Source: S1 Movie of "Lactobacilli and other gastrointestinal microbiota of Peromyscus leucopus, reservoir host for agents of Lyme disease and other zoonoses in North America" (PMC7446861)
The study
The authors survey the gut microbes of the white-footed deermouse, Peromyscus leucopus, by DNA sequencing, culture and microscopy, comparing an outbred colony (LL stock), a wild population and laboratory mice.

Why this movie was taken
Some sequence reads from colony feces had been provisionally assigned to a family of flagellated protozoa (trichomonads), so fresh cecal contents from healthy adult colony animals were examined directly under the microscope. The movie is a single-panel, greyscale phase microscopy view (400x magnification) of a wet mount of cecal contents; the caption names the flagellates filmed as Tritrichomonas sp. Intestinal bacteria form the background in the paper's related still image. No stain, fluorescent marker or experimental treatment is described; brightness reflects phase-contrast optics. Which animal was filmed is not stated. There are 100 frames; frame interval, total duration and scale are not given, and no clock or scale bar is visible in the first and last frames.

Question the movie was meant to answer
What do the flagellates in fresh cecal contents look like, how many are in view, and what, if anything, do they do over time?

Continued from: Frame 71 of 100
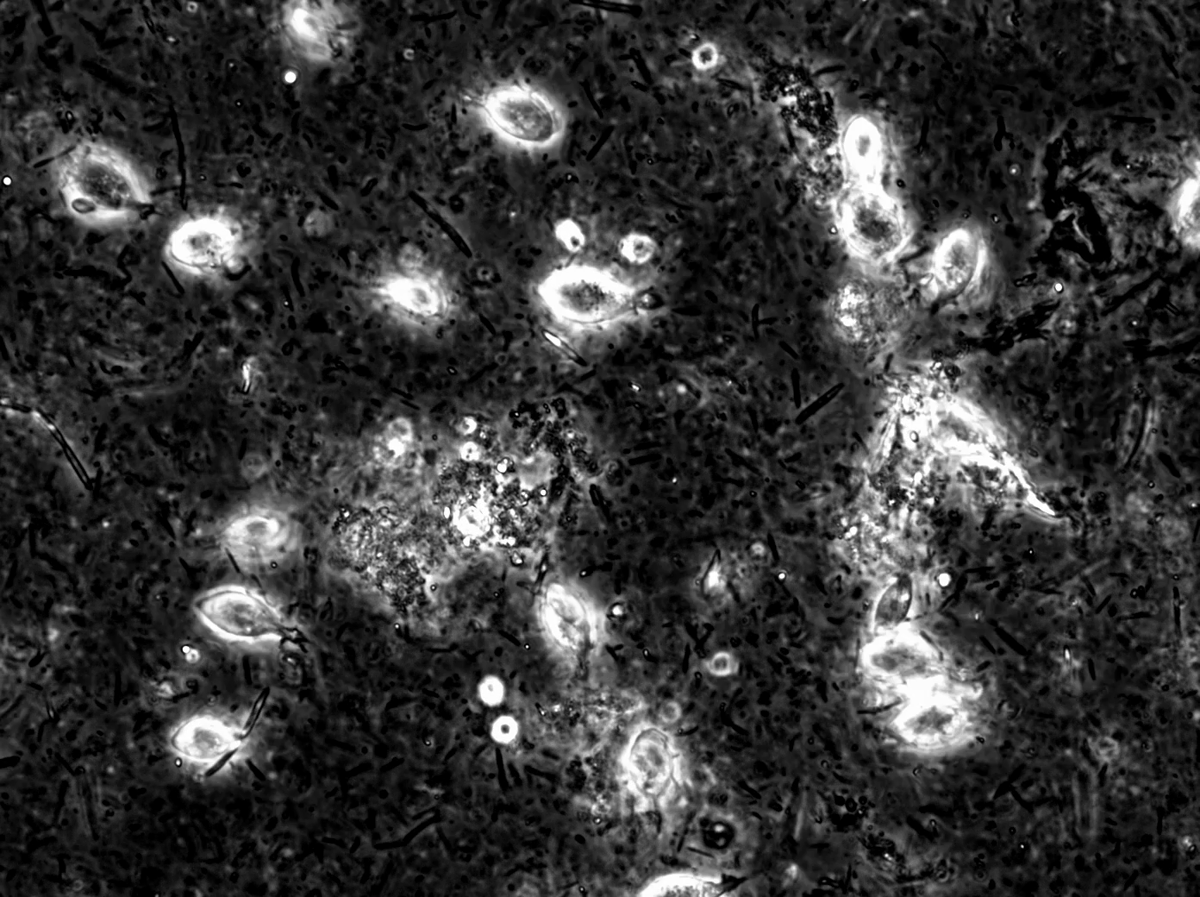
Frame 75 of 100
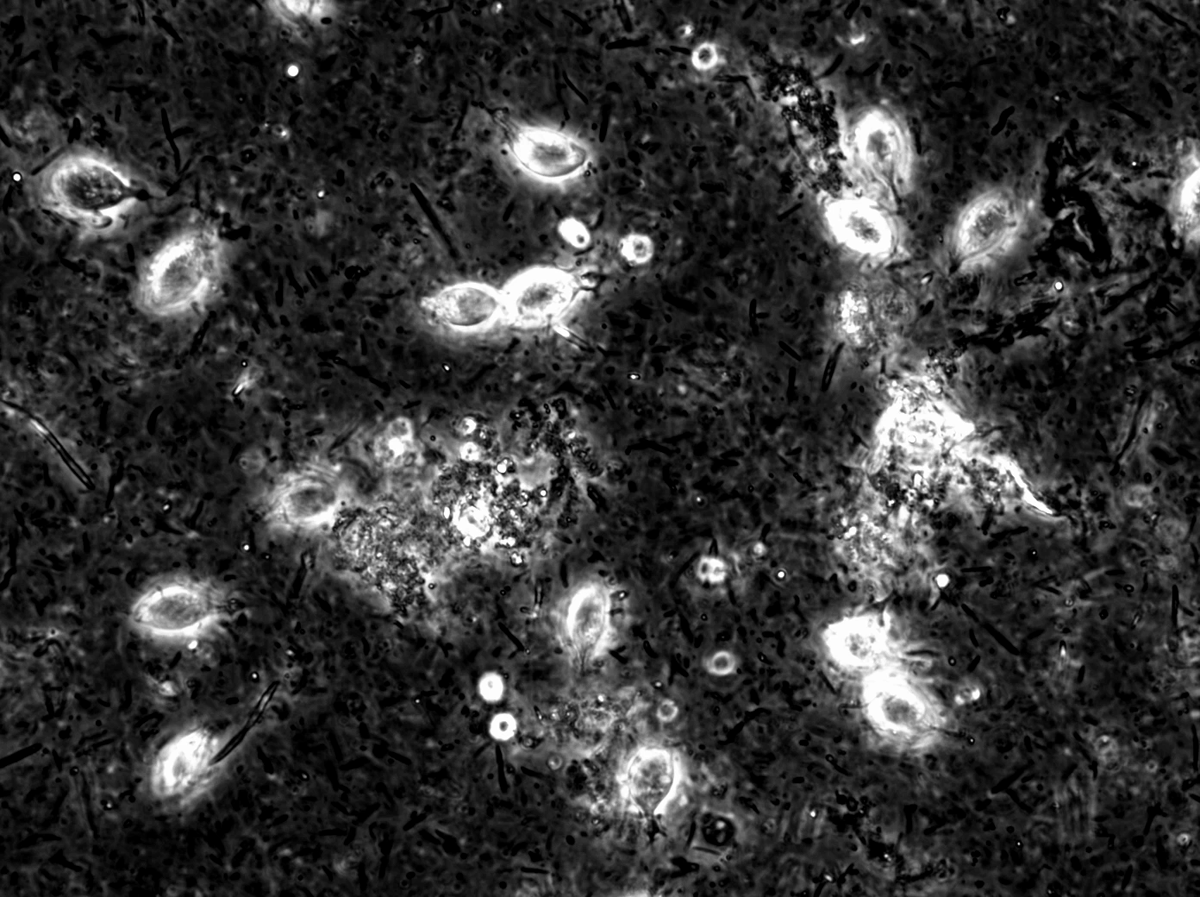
Two flagellates near the center have built a convincing dividing-cell look-alike by swimming together. The beaded cell moved left as the compact, bright one approached from the other side, and their leading ends met while their narrow tips, one still carrying its bead, pointed away. The dumbbell outline therefore joins two complete cells and is not a cleavage furrow. Before contact, the compact cell lengthened, shortened to a round-headed form with a tail, then lengthened again, which fits rolling and tilting as it swims.

The blurred left-side cell moved up to the large clump's edge but stayed out of focus, so it probably lies at a different depth and may not be touching the debris. The large newcomer seems to have left the sloping edge of the right-hand debris for its upper part, favouring sliding over lasting deformation, though its outline remains hard to separate. The lemon-shaped cell kept swimming up and right, away from it.

The lower-right pair moved left still touching, with no sign of separation, while the slender dark flagellate slid into overlap with the upper cell. That cell's dark, knobbed tip came back into view behind it, so it had probably tilted rather than lost all its load.

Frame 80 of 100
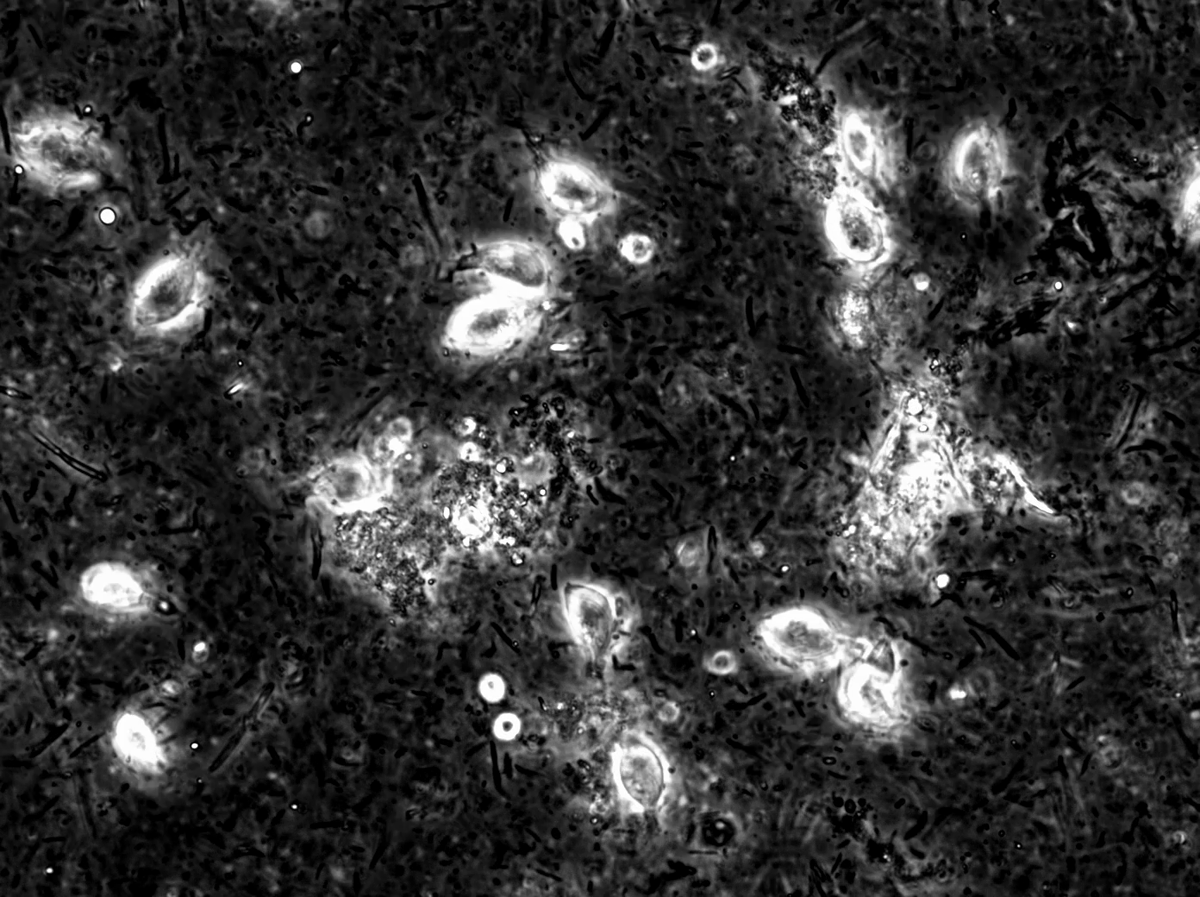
The flagellates' soft bodies let them squeeze past one another as each keeps its own heading. Near the center, the dumbbell came undone: the two cells slid through overlap into a side-by-side stack, the bright one passing leftward beneath its partner. The upper cell's thin, dark tip now trails to the left. This sliding confirms that the waist was contact between complete cells and not a cleavage furrow.

The blurred cell at the large clump came into sharp focus, then pushed its blunt end onto the clump's margin with a debris-bearing tip trailing outward. It therefore probably did reach the clump's depth, contrary to my last note, though grazing remains unproven.

In the lower-right pair, the upper cell pulled left until mainly a narrow trailing end linked it to its partner. The slender dark flagellate slid across the gap between them and onto the partner, whose outline became hooked where the two bodies overlap. A sticky axostyle tip fits the remaining link, but division is still not excluded.

At the lower left, one cell carried its beaded tip along, while its neighbour turned compact and left a dark rod behind, so that rod was not firmly attached.

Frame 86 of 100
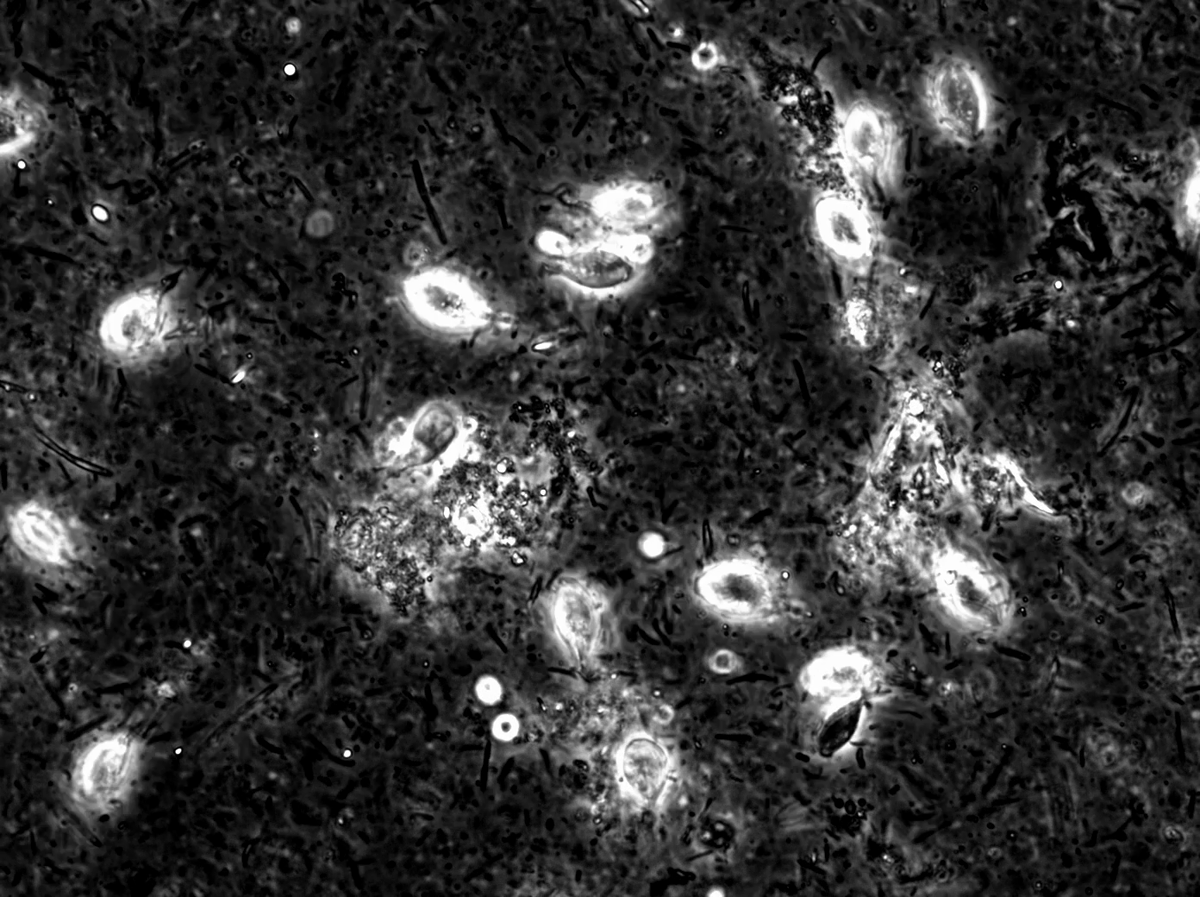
The flagellates have settled two open questions by swimming apart. The lower-right pair separated: the leader moved left as a whole, plump cell with no strand to its partner, carrying a ring-like bead at its own trailing tip, so prolonged sticking now fits better than division. Its former partner turned compact as the slender dark flagellate came out from beneath it, lens-shaped with a thin tail. That cell has now crossed both members of the pair under its own power, so overlap explains the earlier hooked outline; its darkness probably reflects its depth or an edge-on view.

At the right-hand debris, the large newcomer emerged from the lower side with its full oval outline, favouring sliding over or through the material rather than lasting deformation. It is now crossing a small bright body there.

Near the center, the stacked cells parted. The bright one went left blunt end first, its beaded axostyle tip trailing, while its partner narrowed as it slid away, then met the cell beside the small round bodies. Those bodies now lie between the two cells, still intact.

The cell at the large clump moved up along its margin and onto other round bodies, so it was not fixed there; no uptake is visible. The lemon-shaped cell is far off, swimming toward the top edge.

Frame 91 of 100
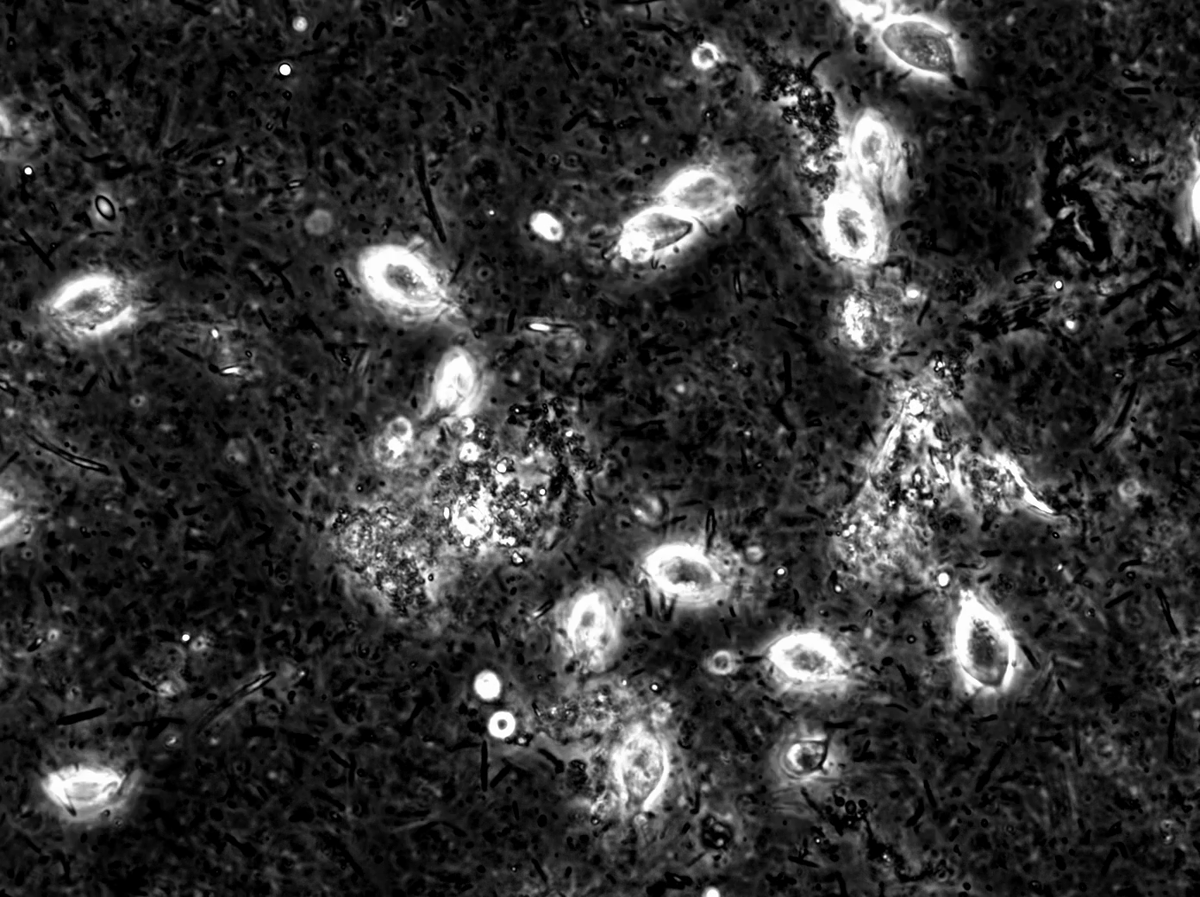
The flagellates keep pulling forward blunt end first, and what they cross usually stays behind intact. Near the small round bodies, the lower cell slid right and up over one of them, so that its bright disc showed within the cell outline while hardly moving. This fits overlap better than engulfment, although the disc still underlies the cell's trailing end. The other body remained outside as the two cells moved off end to end.

The cell at the large clump likewise swam off its margin and away from the round bodies there, its narrow end still pointing back at them.

At the lower right, the former partner regained a full oval as it moved left. The slender dark flagellate swam away from it and shortened to a compact, ringed outline, probably by tipping end-on.

The large newcomer is now free of the debris, upright and tapered at both ends, and the small bright body it crossed stayed behind intact. At the top edge, the lemon-shaped cell has met another flagellate coming into the field. The upper-right pair remains in place.

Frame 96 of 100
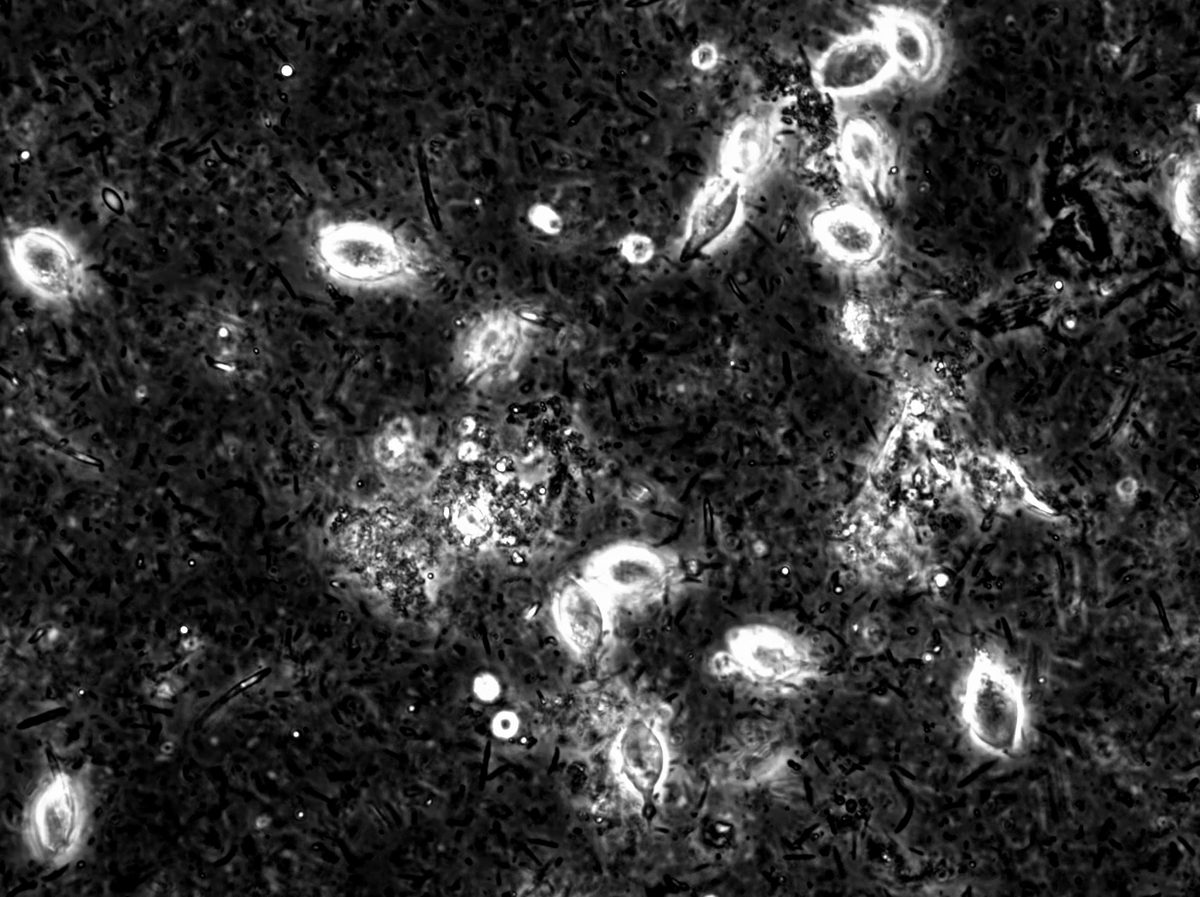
The flagellates have now largely settled the engulfment question near the center. The lower cell of the end-to-end pair swam up and right, its body stretching into a tapered form with a dark tail, and the small round body slid out from under its rear and stayed behind intact. It was therefore overlap, not uptake. At the top, the lemon-shaped cell and the flagellate that came in there slid past each other and still touch.

The cell that left the large clump turned compact and bright, then blurred as it moved up and right, probably tipping end-on and swimming out of the focal plane. The lower-left cell likewise passed through a compact outline while turning about a right angle, then elongated again.

Below the clump, the former leader of the lower-right pair moved left, bead still trailing, until it touched a cell that has long stayed there: another "pair" formed by convergence. The former partner at the lower right swam left onto a small round body, which could again be simple overlap. The slender dark flagellate blurred and faded, as it would on swimming out of the focal plane. The upper-right pair still holds its place.

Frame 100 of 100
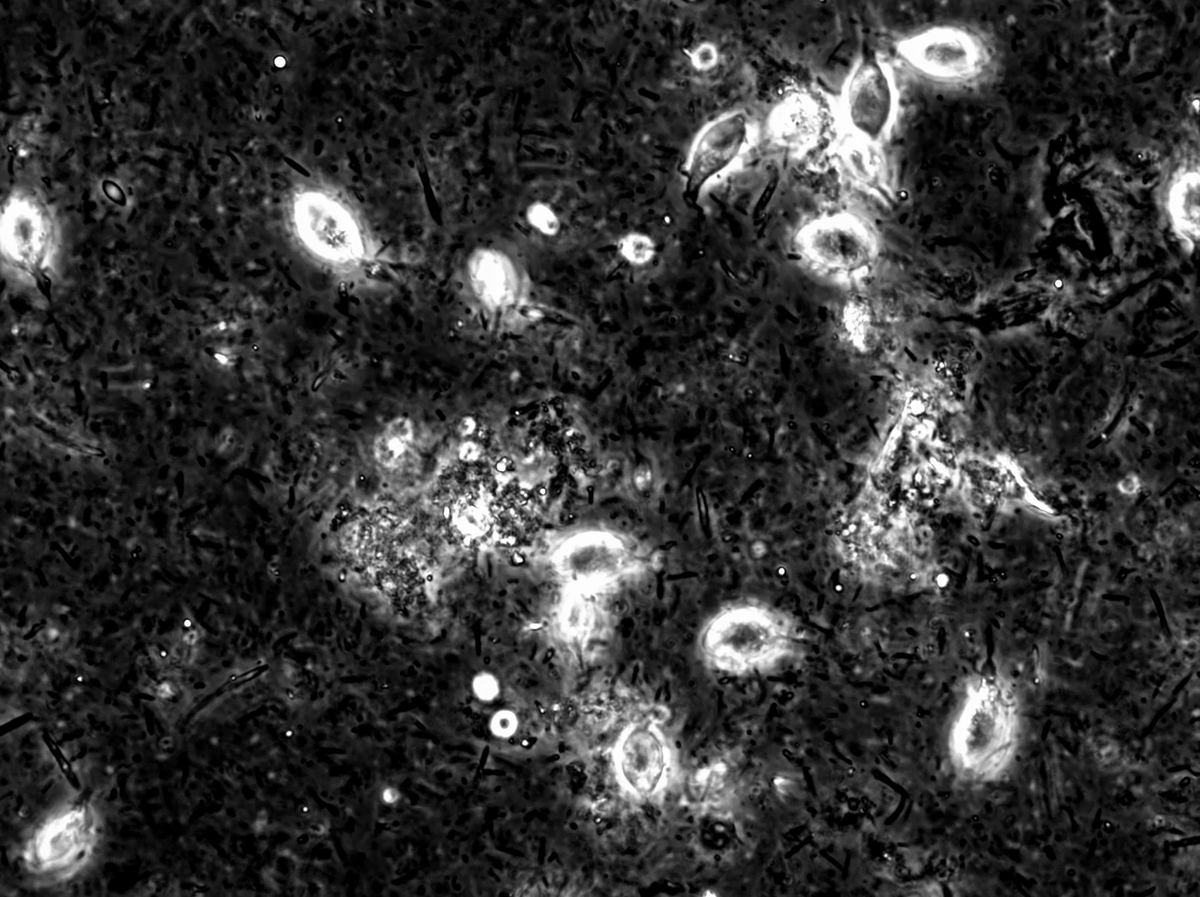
The flagellates end the movie as they began: whole, motile cells that part and regroup. Beside the upper clump, the end-to-end pair separated; one cell moved right onto the debris and became round and granular, probably tipping end-on, while the other moved up with its dark tail trailing. The top pair also came apart as one cell moved right and the other swung upright and downward. The long-resident pair there still only pivots.

The blurred cell sharpened as it swam upward, leaving a bright rod behind. By contrast, a ring-like particle followed the upper cell below the clump, and the left-edge cell carries its beaded tip along, so only some debris sticks. At the lower right, the small round body is no longer distinguishable beside its flagellate; overlap is likely, but uptake cannot be excluded.

Overall, the movie shows living, independently swimming protozoa, consistent with *Tritrichomonas*, with no demonstrated division or engulfment.

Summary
The flagellates are single cells swimming through the dense bacteria, digesta and probably mucus of the cecum. *Tritrichomonas* is known to carry three anterior flagella, a recurrent flagellum along an undulating membrane, and a projecting axostyle tip (PMC8630684, PMC6005970). Individual flagella were not resolved here, but tapered rear tips and marginal fringes fit that plan.

No time scale is given, so times are frame numbers. From frame 1 the cells looked intact, and by frame 9 neighbours were travelling in different directions past nearly stationary clumps, which shows self-propulsion. Most travelled blunt end first, covering roughly an eighth of a body length per frame when moving freely, and changed outline as they turned, probably by tilting. Contacts formed and broke throughout: the left-moving pair met by frame 25 and parted by 47, and the central "dumbbell" formed at 75 and was apart by 86. The lower-right pair, touching from about frame 40 when both were in view, separated by about 83. A slender dark flagellate swam from beneath the right-hand debris across both of its members (frames 60 to 88). Apparent engulfment near the center proved to be overlap by frames 67 and 96, and a body crossed beside the right-hand debris was also left behind by 90.

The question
The movie answers partly. It clearly shows plump, oval to teardrop cells, many with a pointed and often debris-bearing rear (frames 56, 75, 100). About 15 are in view at frame 1, and roughly 15 to 20 in later frames as cells enter, leave and change focus. They swim, turn, pivot, touch and separate (frames 9 to 100). No division or engulfment was demonstrated, though the lower-right pair was already in contact or nearly so when it entered, and uptake at frame 100 cannot be excluded. Absolute speed and size cannot be given. The cells are consistent with *Tritrichomonas*, but the view does not resolve flagellar number, so it cannot establish genus or link them to the DNA reads.

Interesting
First, particles ride on many rear tips (frames 56, 63, 75, 100), while other rods are left behind. The axostyle tip may be selectively adhesive, perhaps helping cells anchor. I am fairly confident of the carriage, but less so of adhesion or function. Offering coated beads and mucus while imaging faster at high magnification would test this.

Second, some sites stay occupied while other cells roam: the upper-right pair, a cell at the lower clump and one at the right edge (frames 1, 30, 56, 75, 100). A cell below the large clump swam freely until about frame 28, then stayed to the end, its debris-bearing tip keeping nearly the same place while its body swung. This favours tethering by the rear tip in that cell; grazing or poor health could explain others. Long tracking with viability dye and fluorescent bacteria would separate these.

Third, contacts can persist, as in the lower-right pair (about 40 to 82), where each cell had its own beaded rear tip. Sticky tips are likelier than late division or mating, with moderate confidence. Mating is not absurd, since a mouse *Tritrichomonas* expresses meiosis genes, consistent with sexual or parasexual replication (PMC10944700). Recording pairs from formation to separation, with nuclear and tubulin labels, would show whether either cell is dividing.

